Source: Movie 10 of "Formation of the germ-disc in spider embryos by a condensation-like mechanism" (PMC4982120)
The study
The author uses live imaging, cell-outline stains and injected inhibitors to study how the germ-disc, the dense group of cells that will become the embryo proper, arises in the common house spider Parasteatoda tepidariorum.

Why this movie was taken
It tests the role of the embryo's own (zygotic) transcription. Two embryos were injected at early stage 1 (2-5 h after egg lay) and filmed side by side: left, water ("control"); right, alpha-amanitin ("alpha AM"), an RNA polymerase II inhibitor that blocks new mRNA synthesis. This is bright-field imaging at room temperature with no fluorescent marker. In bright field, nuclei are seen with their attached perinuclear cytoplasm among yolk globules; cell outlines are not visible. The clear round outline at the left of each embryo is not identified in the paper. The printed clock is in hours, counted from injection, and runs from 0 to 23 h over 143 frames (about 10 min per frame if evenly spaced). Scale bar 200 µm.

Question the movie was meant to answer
Does early development differ between water-injected and alpha-amanitin-injected embryos, and if so, when and in what way?

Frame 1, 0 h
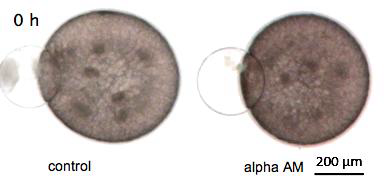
Each egg is a yolk-packed sphere, a little over half a millimetre across, in early cleavage. Its working units are nuclei wrapped in islands of cytoplasm, which stand out as dense patches among the yolk globules. In this spider, other work shows that nuclei divide in near synchrony, move outward to the egg surface and become enclosed in cells from about the 16-nucleus stage. Many of these cells later gather on one side as the germ-disc, while the rest of the egg keeps a sparser cover.

The egg starts with maternal RNA and protein, which in many animals can drive cleavage alone. Alpha-amanitin stops RNA polymerase II from making new mRNA but leaves maternal messages in place, so the step at which the treated embryo departs from its water-injected sibling should show where zygotic transcription becomes necessary.

Both embryos now hold few, widely spaced nuclei and show no germ-disc. About seven patches are visible in the control, some elongated, perhaps because they are dividing. The treated embryo shows about four to six, several faint, probably because they lie deeper in its more opaque yolk. These are minimum counts, and a difference this early need not be a drug effect.

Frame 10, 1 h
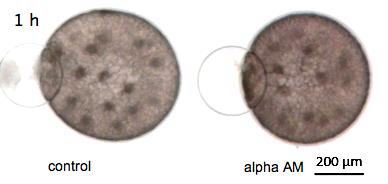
Both embryos pass through one round of nuclear division, so the drug has not stopped cleavage at this stage. In the control, the cytoplasmic islands stretch and split into pairs at nearly the same time across the visible side, supporting the earlier guess that elongated patches were dividing. Visible islands rise from about seven to about fourteen. Each daughter is smaller and more compact, as expected if it inherits only part of the parent's cytoplasm, and one clear pair ends up roughly 90 µm apart. Spindle elongation and astral microtubules probably drive this separation, spreading the nuclei through the yolk.

The treated embryo's islands also stretch and split within about the same hour, reaching at least nine or ten, though some stay blurred. This fits division run by maternal products, provided the inhibitor is already active, which the frames cannot show. Some extra patches could be nuclei rising into view, but the paired splits show that division contributes. Neither embryo has a germ-disc.

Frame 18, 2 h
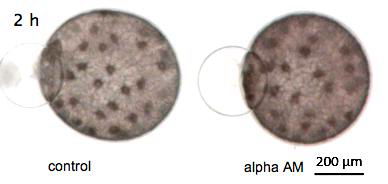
Both embryos complete another round of division, so cleavage continues despite the inhibitor. In the control, neighbouring cytoplasmic islands lengthen together, split into pairs within roughly 20 minutes and then move apart; one central pair settles about 75 µm apart. The islands then hold nearly still, as expected of a fast mitosis followed by interphase. Several daughters show a paler centre ringed by dense cytoplasm, probably the re-formed nucleus. Visible islands rise from about fourteen to over twenty.

The treated embryo's islands also stretch and pair, perhaps one frame later, reaching about eighteen to twenty. That lag is too small, in single embryos, to credit to the drug. Maternal cell-cycle products probably still suffice. Islands look sharper in both embryos, suggesting that nuclei are nearing the surface. By these counts, both have probably passed the stage when cells enclose the nuclei, though no membranes are visible. Spacing remains broad, with no germ-disc.

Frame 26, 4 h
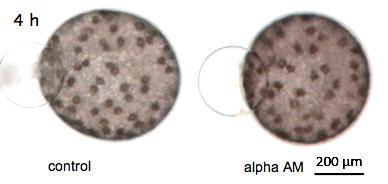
Both embryos pause in an interphase-like state and then complete a third observed round of division, so cleavage still does not visibly depend on new transcription. In the control, cytoplasmic islands hold their places for at least half an hour, then lengthen and split across the visible side within about 30 minutes, raising the count from over twenty to roughly forty. The treated islands follow one or two frames later, reaching at least thirty; the lag remains too small to assign to the drug.

Daughters are smaller and more compact, many with a pale centre that is probably the re-formed nucleus. Several central control sisters settle only about 45 µm apart, against roughly 75 and 90 µm in earlier rounds. Shorter spindles and asters, or confinement within smaller cells, could explain this, though membranes remain unseen. Islands stay spread over the visible surface in both embryos, without a germ-disc.

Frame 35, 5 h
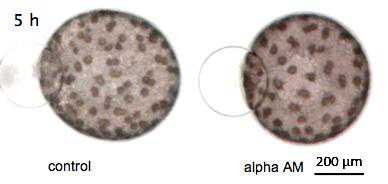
Both embryos spend most of this interval in an interphase-like state and then enter a fourth round of division, so the treated embryo still cycles without a visible need for new transcripts. For roughly an hour the cytoplasmic islands keep nearly the same neighbours. Many swell or lengthen slightly around a paler centre, probably as nuclei enlarge and spindles begin to form.

The split itself is quick. In the control, many islands resolve into close pairs within about one frame, raising the visible count from roughly forty to over fifty, while others remain single. The treated embryo is just starting, with a few islands paired or notched and many still elongated. It again trails by about a frame or more, a lag present in earlier rounds and so weak evidence for a drug effect.

Treated islands also become sharper, probably because they are moving closer to the surface. Neither embryo shows gathering toward a germ-disc.

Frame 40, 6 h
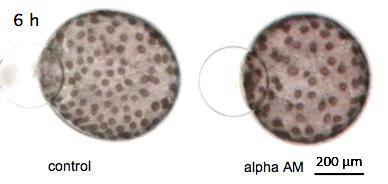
Both embryos carry their fourth observed round of division further, but nuclei no longer divide in near unison. In the control, some cytoplasmic islands had already split by the last note; central ones lengthen and separate over the next 20 minutes or so, and others nearer the clear round outline follow about 10 to 20 minutes later. The "quick" split I described therefore covered only the first cohort. Staggering is expected once cells have boundaries that limit mixing of cell-cycle regulators, though here that is a guess.

Visible control islands rise from over fifty to about seventy or eighty, mostly small, round and apparently back in interphase. Some larger, wider-spaced islands on the side away from the outline show no clear split, so uneven timing may explain the patchy density; it is not yet a germ-disc.

The treated embryo's islands also split and separate, reaching at least fifty, while a few stay single. It still trails, but this division too visibly proceeds under the inhibitor.

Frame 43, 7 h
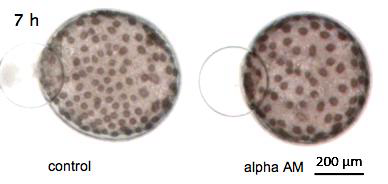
The control finishes its staggered fourth division and begins to rearrange its nuclei. At the margin beside the clear round outline, some late cytoplasmic islands resolve into pairs, while most others are small, round and pale-centred, probably in interphase. Islands near that margin and along the adjoining edge shift roughly 20 to 30 µm toward the middle of the visible side within about 20 minutes, then nearly stop. The larger islands on the opposite side hardly move and remain undivided, so division timing alone no longer explains the uneven density.

Simple rolling would shift the central islands most, so it fits poorly. The egg surface also draws back from its envelope along one edge, so surface contraction may carry cells inward; crowding after division or active crawling are alternatives. This is not yet a distinct germ-disc.

In the treated embryo, a few lagging islands still split and separate, but many stay large and widely spaced, with no comparable inward shift. Given its persistent lag, that difference cannot yet be credited to the inhibitor.

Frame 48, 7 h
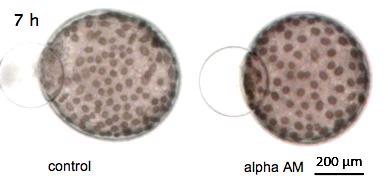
The control's lagging nuclei now divide, so the larger islands I described as remaining undivided were, at least in part, simply late. On the side away from the clear outline, one large cytoplasmic island blurs and swells, then resolves into two small islands within about 20 to 30 minutes; another near the middle does the same. By the end, several near the adjoining margin are elongated, probably entering mitosis. Late division therefore explains some of the uneven density after all.

Islands that divided earlier mostly keep their neighbours and shift only slightly, so the inward movement has not become sustained gathering. A few islands form a tight chain on the late-dividing side, perhaps from division in crowded cells, but there is no distinct germ-disc.

In the treated embryo, at least one large, blurred island also splits into two smaller ones, while most others stay large, round and evenly spaced. Stragglers can thus still divide under the inhibitor; with both embryos finishing this round unevenly, no clear drug effect has emerged.

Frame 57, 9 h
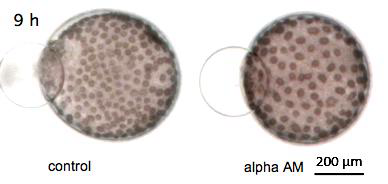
The control completes most of a fifth round of division, while the treated embryo does not follow as a group, making this their clearest difference so far. The last large far-side islands split early in the interval, at about the same time as islands nearest the clear outline; central ones then blur and resolve into smaller daughters. Visible islands rise from about eighty to well over a hundred, mostly small and round. Local cell-cycle timing probably sets this order.

Control islands also clear a patch beside the outline, leaving mostly yolk, as the egg surface pulls further from its envelope along that edge. Many central islands shift roughly 15 to 30 µm away from the outline, and an opaque clump at the far margin about doubles in area. Cells therefore seem to be displaced toward that side, by contraction or crawling, though overlap at the curved margin could add to the clump. The islands still spread broadly, without a distinct germ-disc.

In the treated embryo, about six islands blur and split one by one, yet most stay large, evenly spaced and among the same neighbours. The gap now exceeds the earlier lag of a frame or two. Missing zygotic transcripts could be slowing the cycle; a slower individual embryo or injection damage could too.

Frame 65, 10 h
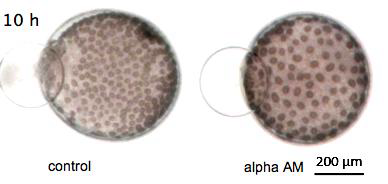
The control finishes its fifth round and moves its cells away from the clear outline, toward an opaque clump growing at the far margin. Blurred central islands resolve into small, pale-centred ones, probably back in interphase, and a lone large island in a yolk clearing on the far side blurs, enlarges and is replaced by smaller ones, so it probably divided late too.

The bare strip beside the outline widens as its neighbours move off. Islands in the half away from it shift together by about 20 to 40 µm in 80 minutes, while the clump again about doubles, to some 75 µm across. Division alone would not produce this shared drift, so directed cell movement or surface contraction is likely. In this spider a small cluster of cells is known to ingress early, forming the primary thickening where the disc centre will lie (PMC5574703); this clump is probably its start. There is still no sharp germ-disc border.

In the treated embryo, several large islands blur and split within about 20 to 30 minutes. Their daughters match smaller neighbours, suggesting late completion of the fourth round. The inhibitor has therefore not abolished mitosis, but many large islands persist, and no comparable drift, clearing or clump appears. Transcription loss or general slowness could explain this.

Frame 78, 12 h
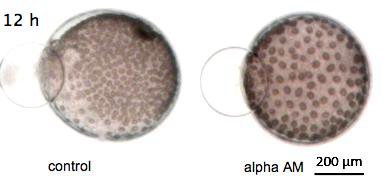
The control's cells now gather into a dense field, the first convincing step toward a germ-disc, while the treated embryo divides only rarely. Control islands close ranks gradually until many nearly touch. They fill the far-side yolk clearing, partly as stretched islands streaming in from the adjoining margin, so that gap was temporary. The opaque clump at the far margin grows darker and broader, as expected if more cells collect there. Meanwhile the margin near the clear outline thins to a few wide-spaced islands, and one patch there is left as bare yolk.

Crowding in one region paired with thinning in another points to directed movement, probably by crawling or shape change along the surface. The egg surface also withdraws slightly further from its envelope, so contraction may contribute. Late in the interval many islands look smaller and irregular, perhaps from another division or from packing. The field's border is still ragged.

Most treated islands keep their size, spacing and neighbours for over two hours. At least two nevertheless swell, fade for about 30 minutes and give way to a pair of small islands, probably single mitoses. Having divided together every 80 to 120 minutes at first, these cells now divide singly and seldom. This fits a need for zygotic transcripts in both timely division and gathering, though injury to this one embryo remains possible.

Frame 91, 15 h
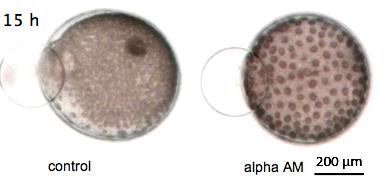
The control's cells close into an almost continuous, finely textured sheet, probably through at least one more division plus packing. Patches of islands blur and then reappear as much finer grain over the first two hours or so, as expected if local groups pass through mitosis, although single splits can no longer be resolved. Bare yolk and wide-spaced islands persist near the clear outline, so the sheet is polarised, but its edge is still not a crisp germ-disc rim.

The opaque clump, roughly 80 µm across, comes into face view some 60 to 70 µm in from the far margin. It does not travel alone: surrounding sheet moves the same way by similar distances, roughly 60 to 70 µm, while cells near the outline and the bare margin move much less. The egg may be turning inside its envelope, but so uneven a motion also suggests that the sheet compresses toward the bare side. An untreated embryo from the same study carries a similar clump inward, so this is probably the primary thickening rather than injection damage.

In the treated embryo, at least three more large islands swell, pale and give way to smaller ones. Most stay separate and evenly spaced, without gathering.

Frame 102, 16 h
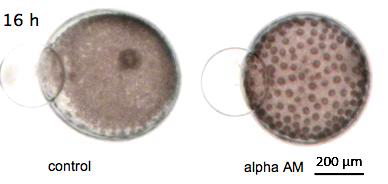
The control's cells now form a compact sheet, and its dense clump looks like an organised structure. Over about 1.8 h the clump moves another 60 µm or so inward, together with the sheet around it, which shifts by about 40 to 60 µm. It rounds up to about 100 µm across and gains a paler centre within an opaque ring. In this spider, cells at the pole of the forming disc are known to constrict their outer ends and make a blastopore (PMC9535882), where an indentation forms as cells move inside (PMC5574703). A dimple with cells piled around it would fit the ring, though depth is not visible here.

Pale yolk streaks between cells fade, probably as cells pack together, and the sheet spreads over the yolk patch beside the clear outline. Bare yolk remains along the adjoining margin, where the sheet's edge is sharper than before.

Treated islands stay large, separate and among the same neighbours. A smudged central row resolves into small islands, perhaps late divisions, but no sheet, bare zone or thickening forms. This strengthens the case that gathering needs zygotic transcripts, although general injury is not excluded.

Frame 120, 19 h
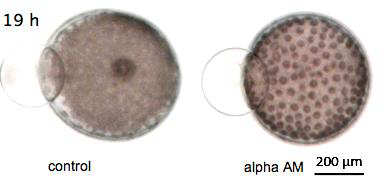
The control now looks like a germ-disc: its cells form an even, compact sheet with the ringed thickening close to its middle. Remaining pale streaks fade, probably because cells close the last gaps over the yolk. A border of bare yolk and scattered cells now shows along the margin above the clear outline as well as below it. The thickening keeps its opaque ring and small pale centre, and its central position strengthens the idea that cells gather or move inside there, though no cell is seen entering.

The thickening travels only about 40 µm in this longer interval, so it has slowed. The lower bare strip narrows as the upper one appears, so part of this movement could be the whole disc turning with its thickening, rather than cells moving within the sheet.

Treated islands stay large, separate and among nearly the same neighbours, with no clear new round of division. They persist without assembling a disc, consistent with gathering needing zygotic transcripts.

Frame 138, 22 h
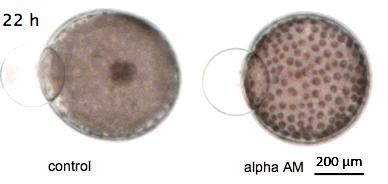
The control's central thickening closes over and becomes more solid. Its pale centre shrinks and disappears within about the first two hours, leaving an opaque mass still roughly 100 µm across. In this spider, cells move inside through a pit at the germ-disc centre, which then closes above them, so a dimple sealing or filling would fit, though depth is not visible. The mass drifts only about 10 to 20 µm, and the disc around it stays even, so most assembly appears complete.

A faint streak then emerges between the thickening and a small dense patch about 130 µm from its centre, toward the upper side of the clear outline. The patch sharpens without clearly travelling. A second, fainter patch appears near the end at a similar distance on the opposite side. These could be internalised cells spreading beneath the surface, or separate groups; no cell can be followed leaving the thickening.

In the treated embryo, at least two central islands swell, pale and are each replaced by smaller ones, probably single late mitoses, while most keep their size, spacing and neighbours. Hours after the control's gathering began, it still has no disc or thickening, consistent with these steps needing zygotic transcripts.

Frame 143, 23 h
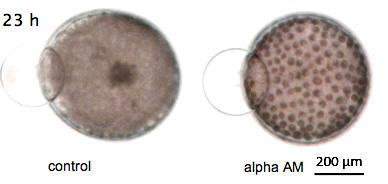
The control's thickening holds its place near the disc centre while its edge becomes more irregular, as might happen if internalised cells loosen or spread beneath the surface. Both small patches, on opposite sides of the thickening and each roughly 130 µm from it, become denser without clearly travelling. With two patches, separate sites of cell entry or clustering are as plausible as cells spreading from the centre; depth and cell paths remain unseen.

In the treated embryo, one large island swells, pales and almost disappears, then two small islands take its place within about 50 minutes. This is probably a late mitosis, so some cells remain alive and able to divide without visibly joining a disc. Most neighbours stay unchanged.

In this pair, early cleavage looks similar, then under alpha-amanitin division slows and is no longer shared across the embryo from about 9 h, and gathering never follows. That fits a need for zygotic transcription, though one embryo cannot exclude injury.

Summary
The spider embryo first divides its nuclei, each in an island of cytoplasm, then gathers the resulting cells over the yolk into a germ-disc. From 0 to about 5 h both embryos cleave in nearly synchronous rounds, 80 to 120 minutes apart, with islands spreading widely over the surface. From about 6 h, division in the control becomes regionally staggered. Between about 8 and 10 h its islands pass one hundred, drift away from the clear outline and leave bare yolk there, while an opaque clump grows at the far margin. Between about 10 and 15 h its cells crowd into a near-continuous sheet, probably by further division plus crawling or surface contraction. The clump, probably the primary thickening, comes inward with the sheet around it, becomes central by about 19 h and loses its pale centre by 22 h, consistent with cells moving inside there, though depth is not visible. By 23 h two small patches flank it.

The alpha-amanitin embryo slows after its fourth round. Islands then divide singly up to 23 h, leaving more, smaller ones, but they stay separate and form no disc.

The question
Yes, they differ, and the movie answers clearly when and how for this pair, but only partly why. At 0 to 5 h both cleave similarly, apart from a small lag in the treated embryo. The 9 h frame shows the first strong divergence: the control has smaller, more numerous islands and a cleared patch, while many treated islands remain large and evenly spaced. At 15 h the control is a polarised sheet; at 23 h it has a disc with a central thickening, and the treated embryo has neither. Early cleavage thus seems independent of new transcription, whereas timely later division and gathering probably need it. In other work, knocking down one early gene, *fuchi*, lets the forming disc's cells spread apart again (PMC9535882), which supports this reading. One embryo per condition cannot exclude injury or toxicity.

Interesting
1. In the same central area, treated islands rise from about 25 at 8 h to about 40 at 23 h, passing the control's roughly 35 at 8 h, when its cells were about to gather. Yet they do not gather. Cell number alone may therefore be insufficient, and gathering may need new gene products. Confidence is moderate, because only one side is visible. Nuclear counts across whole embryos, with cell-cycle inhibition in controls, would test this.

2. The control's thickening travels well over 100 µm before settling centrally, but not alone: the sheet beside it moves with it, while cells near the opposite rim move much less. Turning of the egg and compression of the sheet may both contribute; an untreated embryo from the same study makes a similar journey. The shared movement is clear, its cause uncertain. Tracking labelled nuclei around the whole egg would separate turning from compression.

3. The control's surface begins withdrawing from its envelope at about 6.5 h, near where yolk is later bared, and the gap then widens above the outline to about 35 µm; the treated embryo develops only a narrower gap. An untreated embryo from the same study also develops one, so it need not be an injection leak. Contraction or fluid release could help drive gathering, but confidence is low. Live actomyosin imaging and local myosin inhibition could test contraction, and egg-volume measurements could test fluid release.

